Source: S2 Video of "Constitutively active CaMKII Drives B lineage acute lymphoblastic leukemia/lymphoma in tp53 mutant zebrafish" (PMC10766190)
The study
The authors made a stable zebrafish line in which the rag2 promoter drives a constitutively active (T287D) human CaMKII, fused to EGFP, in lymphocytes. They crossed it into the tp53 mutant (M214K) background and examined lymphocytes in the blood-forming organs and in living fish.

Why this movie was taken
It is one of a pair filmed in the caudal fin of live, briefly anaesthetised adults. This fish carries rag2:EGFP-CA-CaMKII and is tp53 mutant; the companion movie, S1 Video, shows a fish with the transgene, without the tp53 mutation named. The view is a single greyscale epifluorescence panel from a stereomicroscope. The intended signal is EGFP, marking lymphocytes that express the transgene; the paper does not say which of the other bright areas are background. Frames were taken at 20 per second, so 160 frames would cover about 8 s if none were dropped. No clock or scale bar is visible, and the age and health of this fish are not stated.

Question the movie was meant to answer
Can EGFP-positive cells be seen moving through the caudal fin of this fish, and how does their number compare with the companion movie?

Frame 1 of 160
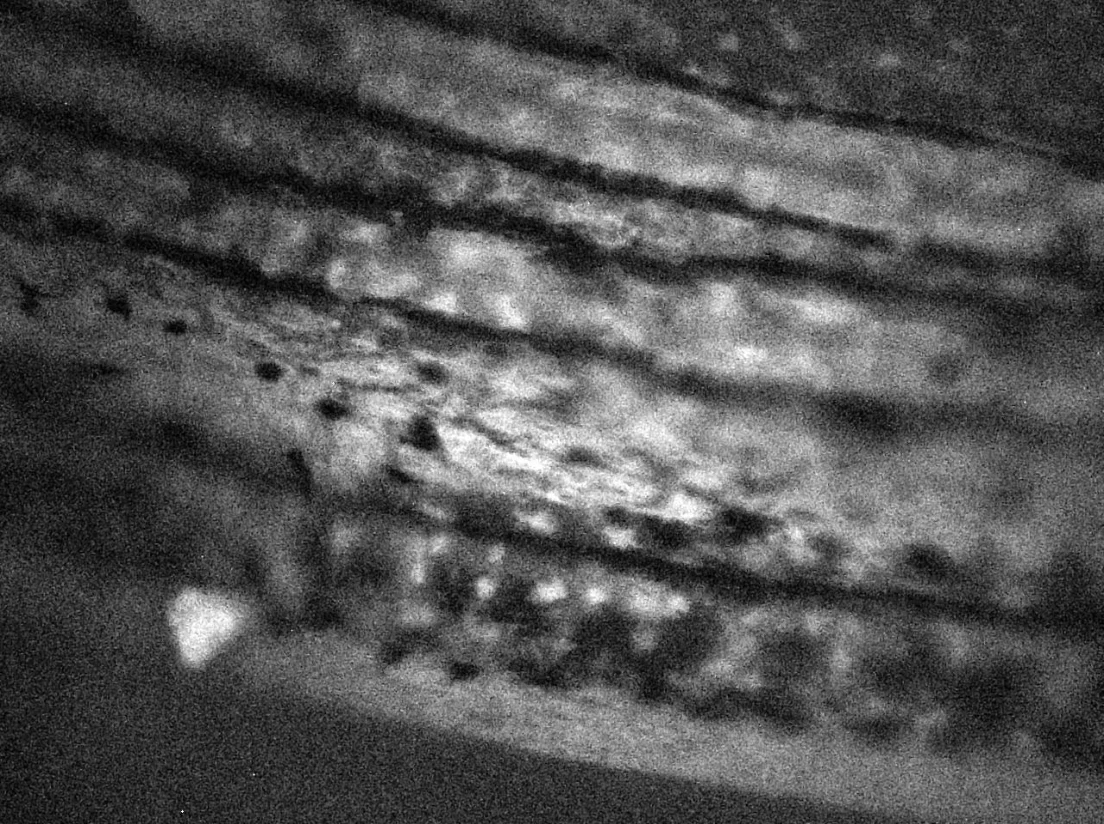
The caudal fin of an adult zebrafish is a thin fan of bony rays joined by soft inter-ray tissue, with skin on both faces. Each ray typically has an artery in its core and veins alongside, so blood cells pass close enough to the surface to be seen in a living fish. Here the long, roughly parallel bands probably follow rays and the tissue between them, toward one edge of the fin; the compact dark spots are probably melanophores, whose pigment blocks light.

The rag2 promoter normally works in developing lymphocytes, where RAG proteins cut DNA to assemble antigen receptors. In this fish it also drives CaMKII carrying T287D, which mimics autophosphorylation and keeps the kinase active without sustained calcium signalling. Mutant tp53 (M214K) weakens the arrest and death that normally remove damaged cells. The movie asks whether cells carrying the EGFP-tagged kinase travel through the fin, and how many do.

In this first frame, the fin has bright streaks and patches along the bands and a row of rounded bright spots among dark pigment near its edge. Any could include EGFP-positive lymphocytes, but skin and pigment-cell autofluorescence or reflection could look similar. Movement along a vessel-like path would identify circulating cells; one frame cannot show flow.

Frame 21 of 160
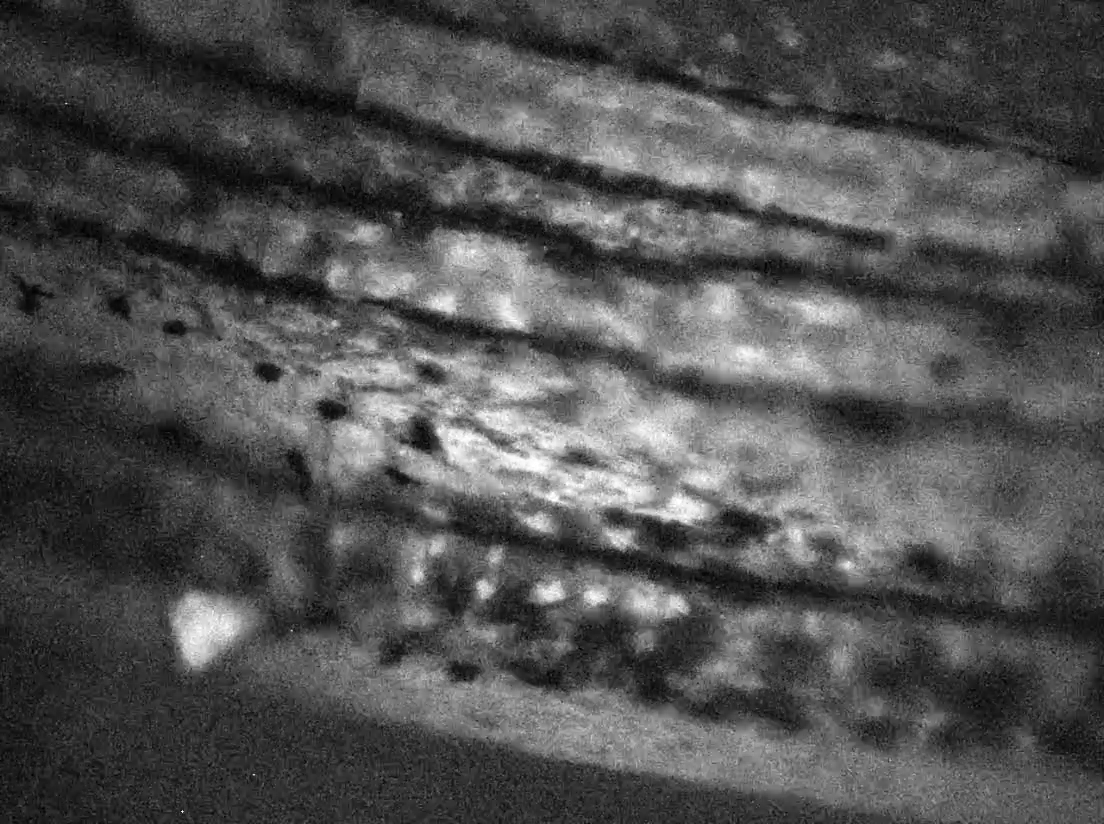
Blood is carrying bright single cells through vessels that run along the margins of the fin rays. About four or five are in view at a time over this interval of about one second. In the vessel beside the dark band nearest the fin edge, next to the melanophores, several rounded cells pass one behind another; another enters the next vessel inward, and others move along the narrow mottled band. All advance along the rays in the same direction, at roughly ten cell widths per second. Their steady, shared progress while the pigment stays put fits cells carried by blood, and they are brighter than their surroundings, as lymphocytes carrying the EGFP-kinase fusion should be. Light-absorbing red cells would tend to look dark instead.

Each ray's core artery is normally flanked by two veins (PMC12924073), so these marginal vessels are probably veins. The gap between two of the rays narrows in the direction of travel, which suggests that the cells are returning toward the fin base.

The row of rounded bright spots near the fin edge, and the large bright body at the edge, do not travel. They are probably fixed skin or pigment-cell signal, or lodged cells.

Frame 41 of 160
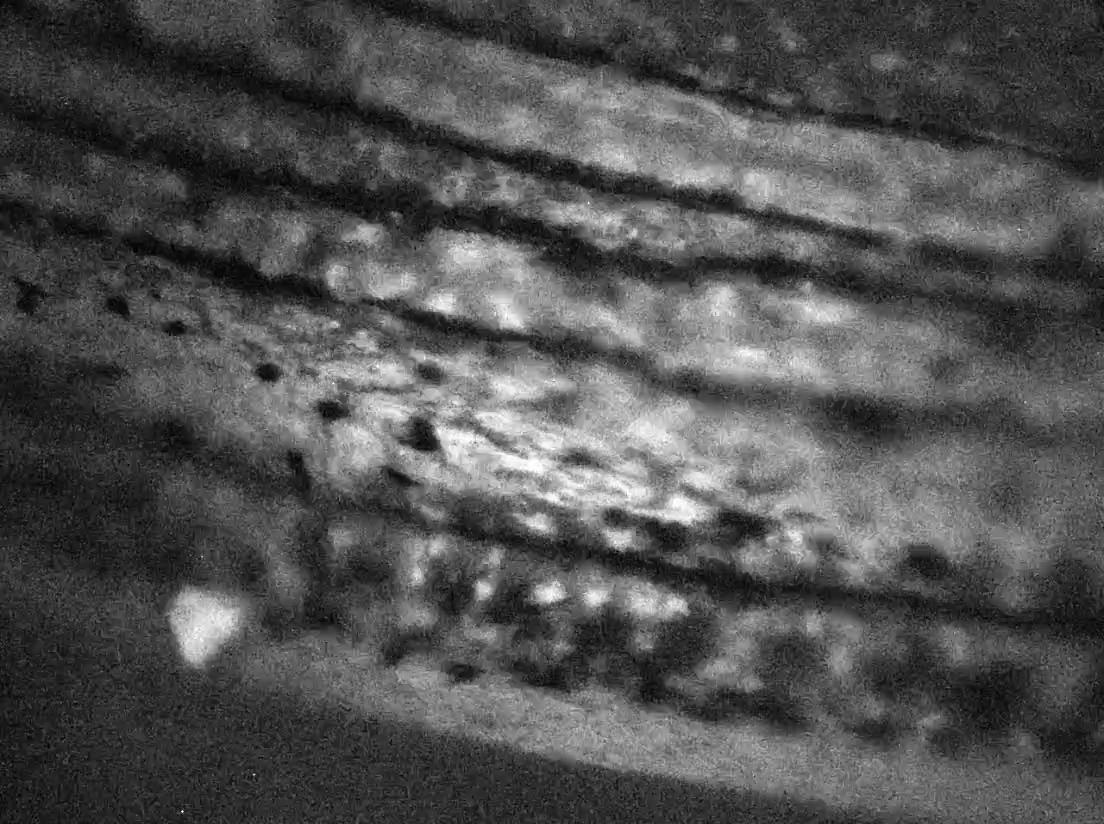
EGFP-bright cells, probably lymphocytes, keep travelling along the ray-margin vessels, still about five in view at a time and all in the same direction. One can be followed for the whole interval in the second vessel from the fin edge, where it entered in the previous second and has advanced steadily since. Two or three others run beside the dark band nearest the edge, spaced well apart, so the labelled cells pass singly rather than as a packed stream.

Not all move alike. A bright cell at the far end of the narrow mottled band covers only about half the distance per second of the others, perhaps because it is in a wider or side channel or brushing the wall. Blood slows near vessel walls, so such spread in speed is expected.

The spots among the melanophores near the edge again keep their places, so they are not part of the circulating pool. Dim cells could still be hidden against the bright tissue. Lymphocytes normally reduce rag2 expression as they mature, so cells with little EGFP left would be missed.

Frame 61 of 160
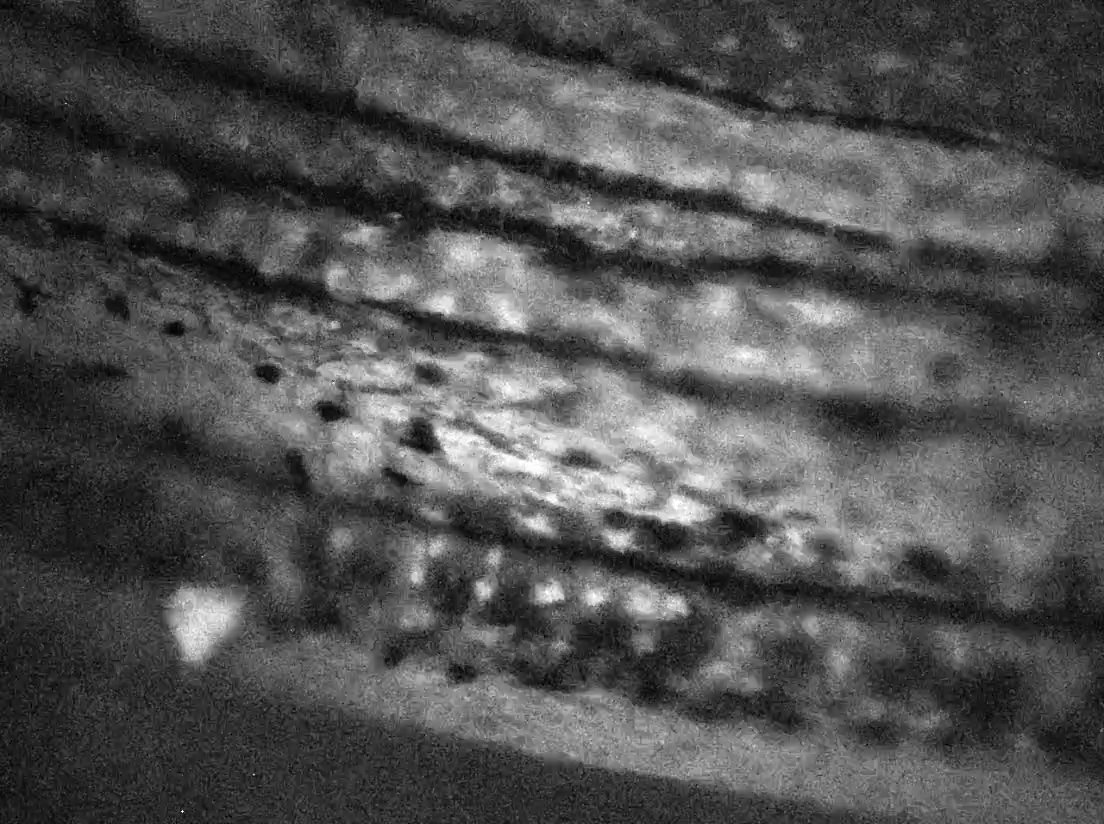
More EGFP-bright cells are passing now: about nine are in view at a time, nearly twice as many as in the first two seconds. They occupy every ray-margin vessel in the field. The second vessel from the edge carries two cells well apart, two files of cells enter the narrow mottled band, and several move beside the dark band nearest the edge. One fast cell cuts obliquely through the tissue on the side away from the fin edge and reaches a ray-margin vessel, as if a cross-vessel feeds into it there.

The grains in the mottled band therefore include cells that advance along it. Two files in one inter-ray band would fit the neighbouring veins of two adjacent rays. The rise in number need not mean that more lymphocytes have entered the blood, because cells arrive irregularly and a few seconds sample only a handful.

A particularly bright cell comes in beside the dark band nearest the edge late in this second. The rounded edge spots remain fixed beside the melanophores.

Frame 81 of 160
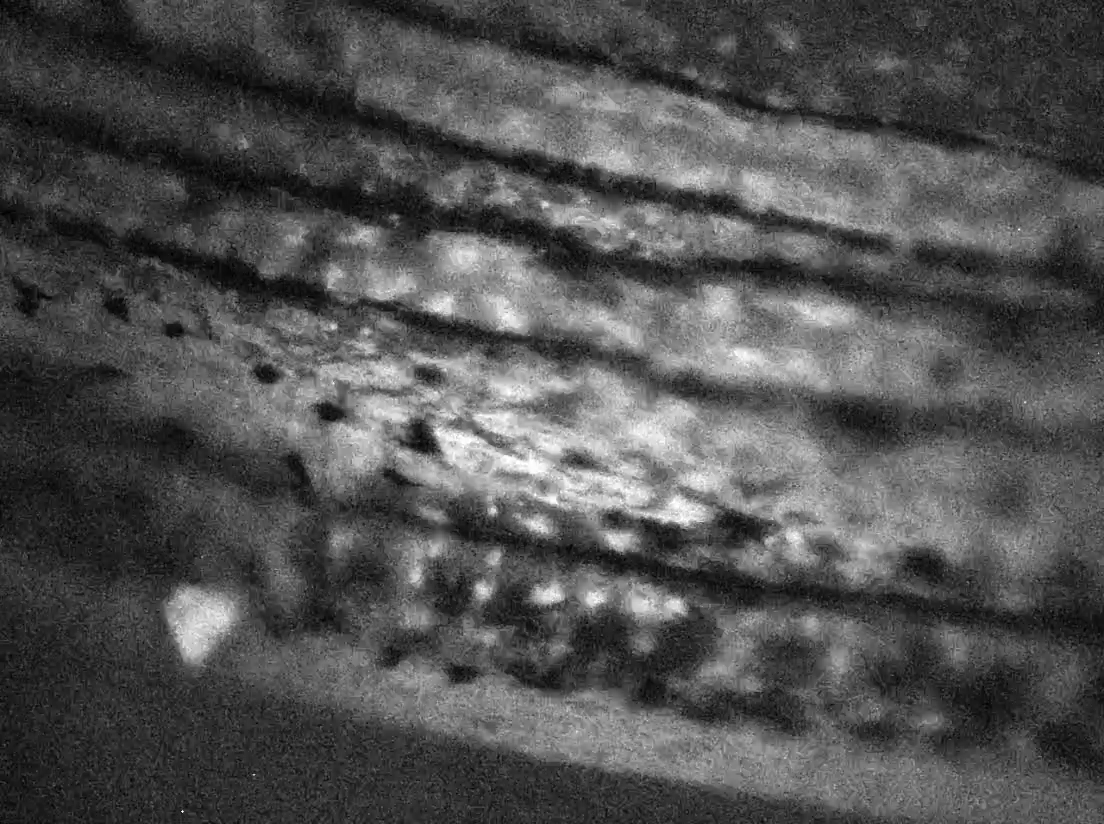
The flow of EGFP-bright cells is at its densest so far, about twelve in view at a time and up to fifteen at once. In the narrow mottled band a short row of points is a group of separate cells following one another along the ray margin, all in the same direction as before. They speed up and draw apart as they go, which is why the pattern soon changes.

The small bright spot beside the dark band nearest the fin edge, near the melanophores, is also a cell in transit. It is the bright cell that entered this vessel in the previous second, and it has moved steadily along to reach this place. In the next vessel inward one cell slows to less than half the usual pace before becoming too faint to follow, so individual cells meet different local flow or contact with the wall.

These are probably lymphocytes carrying the EGFP-kinase fusion, because they are bright rather than dark against the tissue; without an unlabelled sibling, other bright blood cells cannot be excluded. The row of spots nearer the edge remains fixed and should not be counted.

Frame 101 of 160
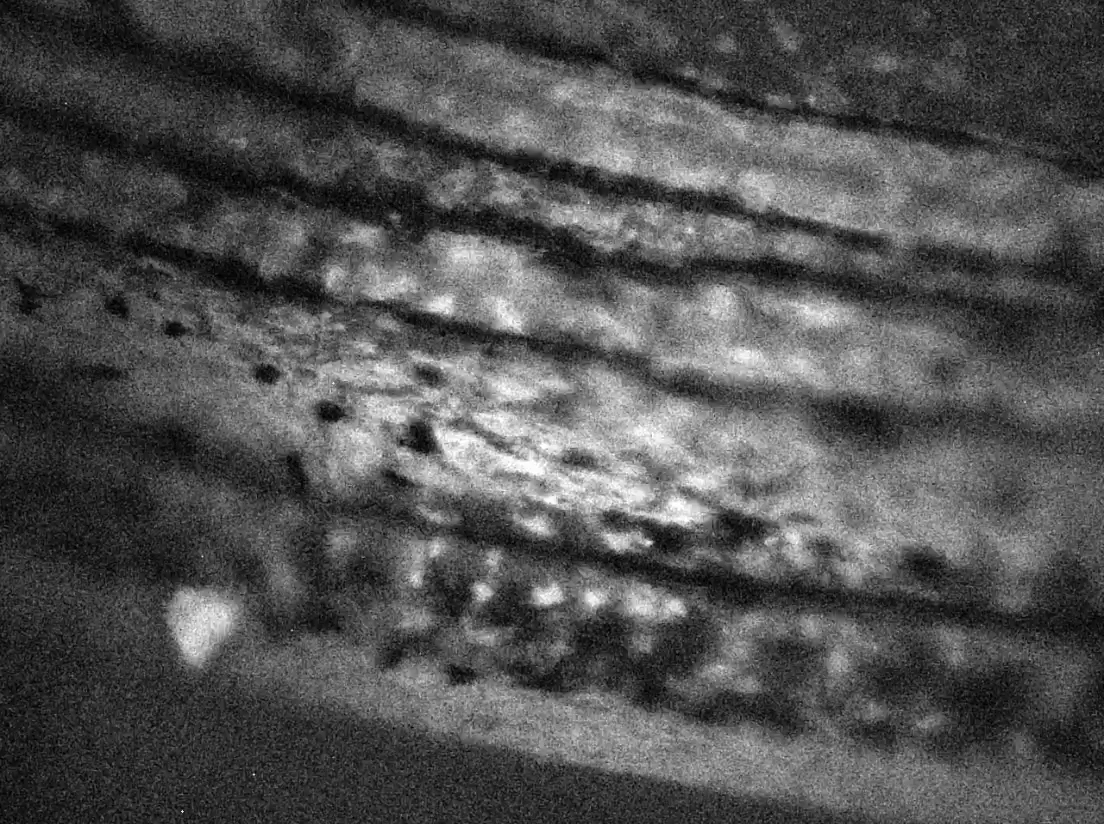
The bright cell beside the dark band nearest the edge has moved on: the spot seen last time is gone from its old place because the cell has travelled farther along the vessel. It passes quickly through one stretch, is briefly hard to see against bright tissue, and is probably what now makes the patch farther along the same band look sharper and broken up. The old and new spots therefore probably mark one cell in transit, with another labelled cell close behind it for part of the way.

About eight EGFP-bright cells are in view at a time, fewer than in the previous second, and all those followed along the ray margins still go the same way. In the narrow mottled band two cells run the length of one margin. A third crosses the other margin for about a third of a second, which is the brief point seen there. The second vessel from the edge carries at least two, and another passes along the farthest vessel.

Labelled cells thus arrive in irregular clusters rather than at an even rate, as expected of a sparse cell type in blood.

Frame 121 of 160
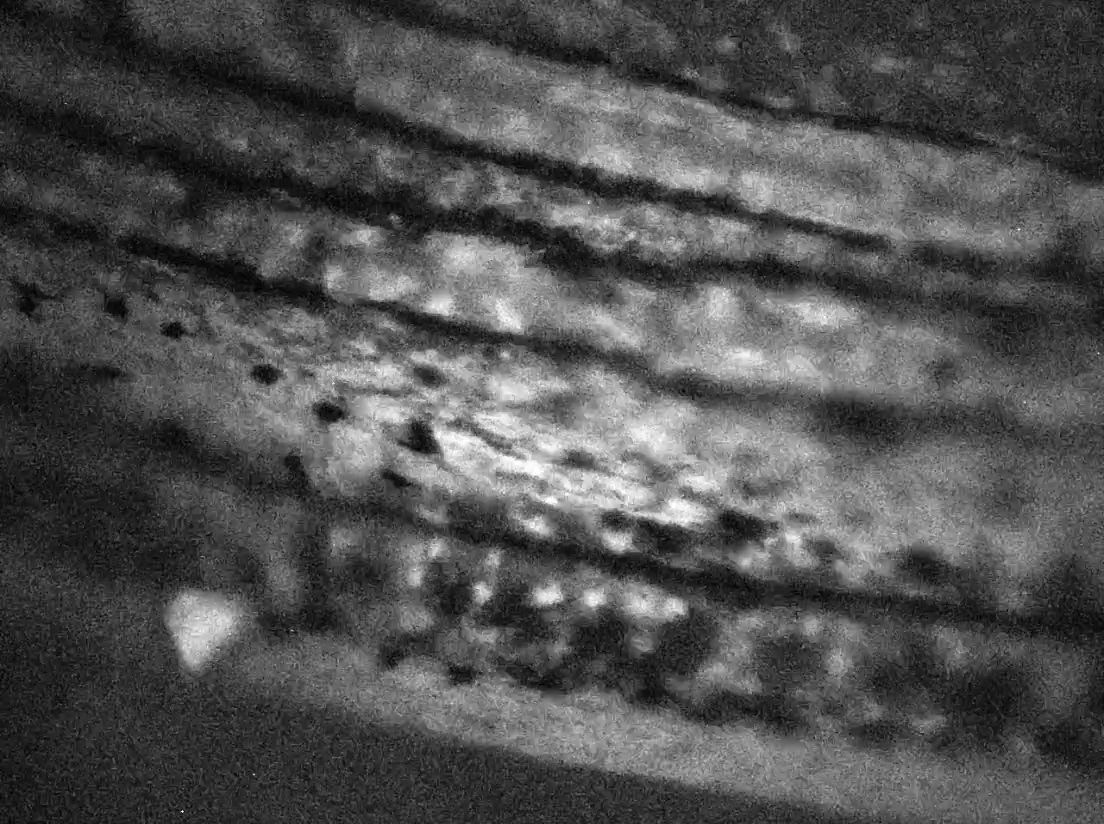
The bright cell leaves the patch beside the dark band nearest the edge early in this second, and the patch becomes smoother as it goes. It continues along the same vessel and is still in view at the end, so the change at the patch was a passage rather than a fading of the tissue.

About eight EGFP-bright cells are in view at a time. Two travel almost abreast in the second vessel from the edge, then separate as one gets ahead. One cell rises out of the tissue of the outermost ray through a short cross-branch and reaches the vessel at the ray's margin. Fin vessels with such connections let cells pass between the channels inside a ray and those beside it, so the labelled cells are not confined to one long vessel.

In the narrow mottled band a few fainter cells still advance, while one bright point holds its place and is probably fixed tissue or a lodged cell. The row of spots nearer the edge also stays fixed.

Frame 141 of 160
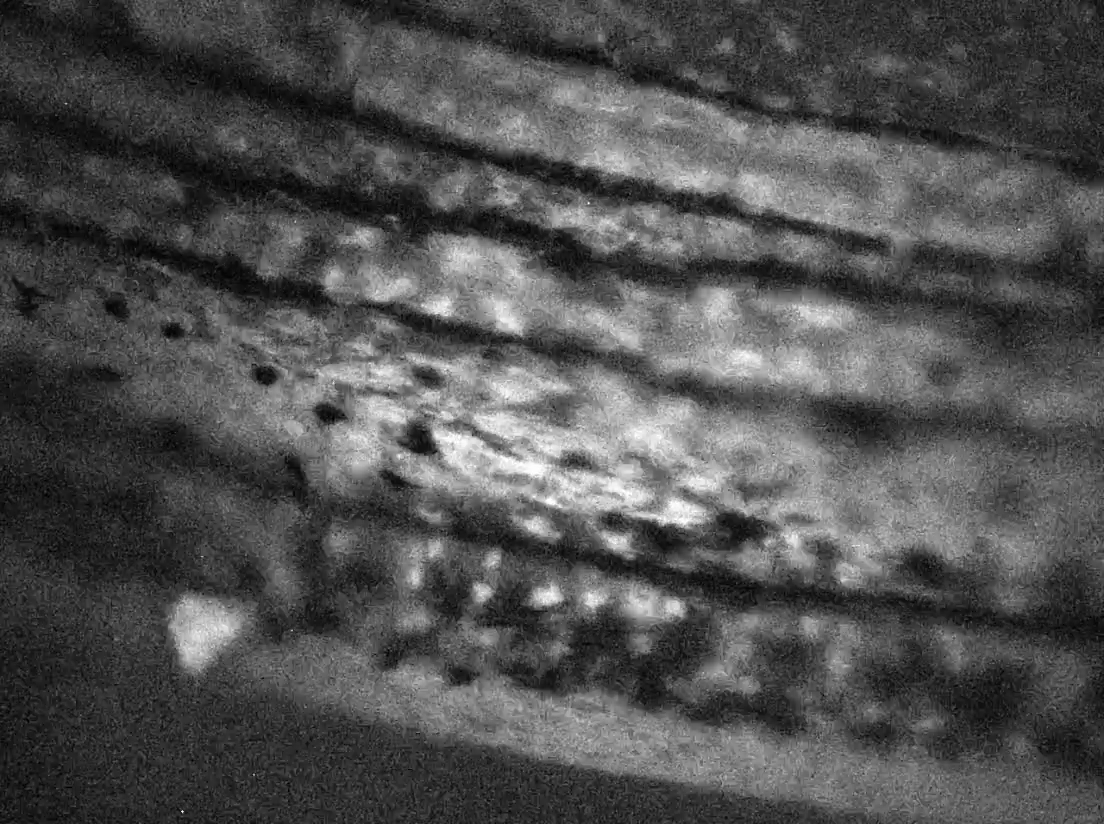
Cells are passing from the outermost ray into the vessel at its margin. Two, about a third of a second apart, move through the same short cross-branch and reach that vessel beside the melanophores. The first is preceded by a faint cell moving inside the ray toward this point, which may be the same cell. Two cells in succession through one path show an open connection there.

The small sharp points that come and go over the patch farther along the dark band are cells moving down the vessel: the bright cell followed for the past few seconds, with others behind it. About eight EGFP-bright cells are in view at a time. The second vessel from the edge still carries the cell followed through the previous second, and a few dim ones remain in the mottled band.

The bright point that keeps its place in the mottled band has been there unchanged since the start, so it is probably fixed tissue, although a firmly stuck cell would look the same. The spots nearer the fin edge stay fixed too.

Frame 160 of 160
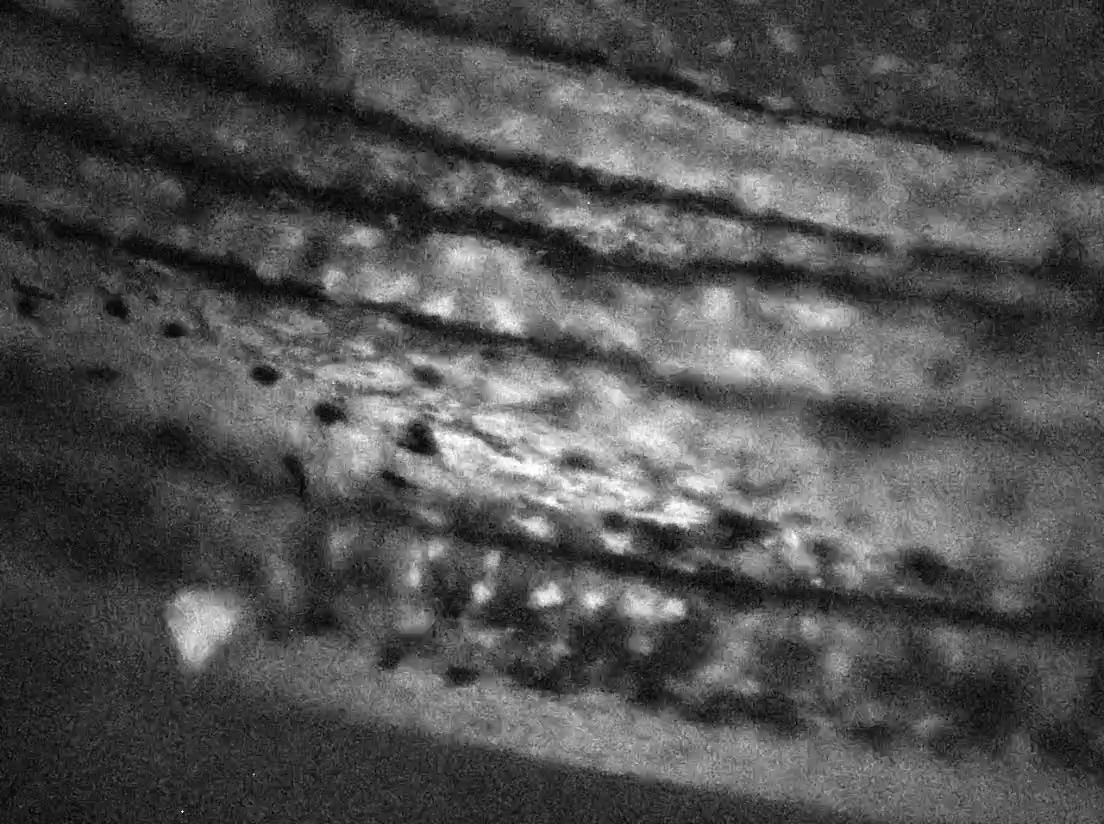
EGFP-bright cells are still flowing at the end of the recording, about six in view at a time. Several pass beside the dark band nearest the fin edge, where spots appear and vanish next to the melanophores because cells move on along the vessel. One cell continues down the second vessel from the edge, one advances along the farthest vessel, and one crosses a ray obliquely along a path that another cell used in the first half-second. The reuse of that path shows a persistent small vessel there.

Over the whole movie nearly all the moving cells travelled the same way along the rays, probably in veins toward the fin base. The number in view rose from about five to twelve and fell back to six within eight seconds, so a single short look would give a poor estimate of the circulating pool. The row of spots nearer the edge has stayed fixed throughout and is not part of it.

The fin of this fish therefore carries many labelled cells, probably lymphocytes expressing the EGFP-kinase fusion. How much of that is due to the tp53 mutation cannot be told from this fish alone.

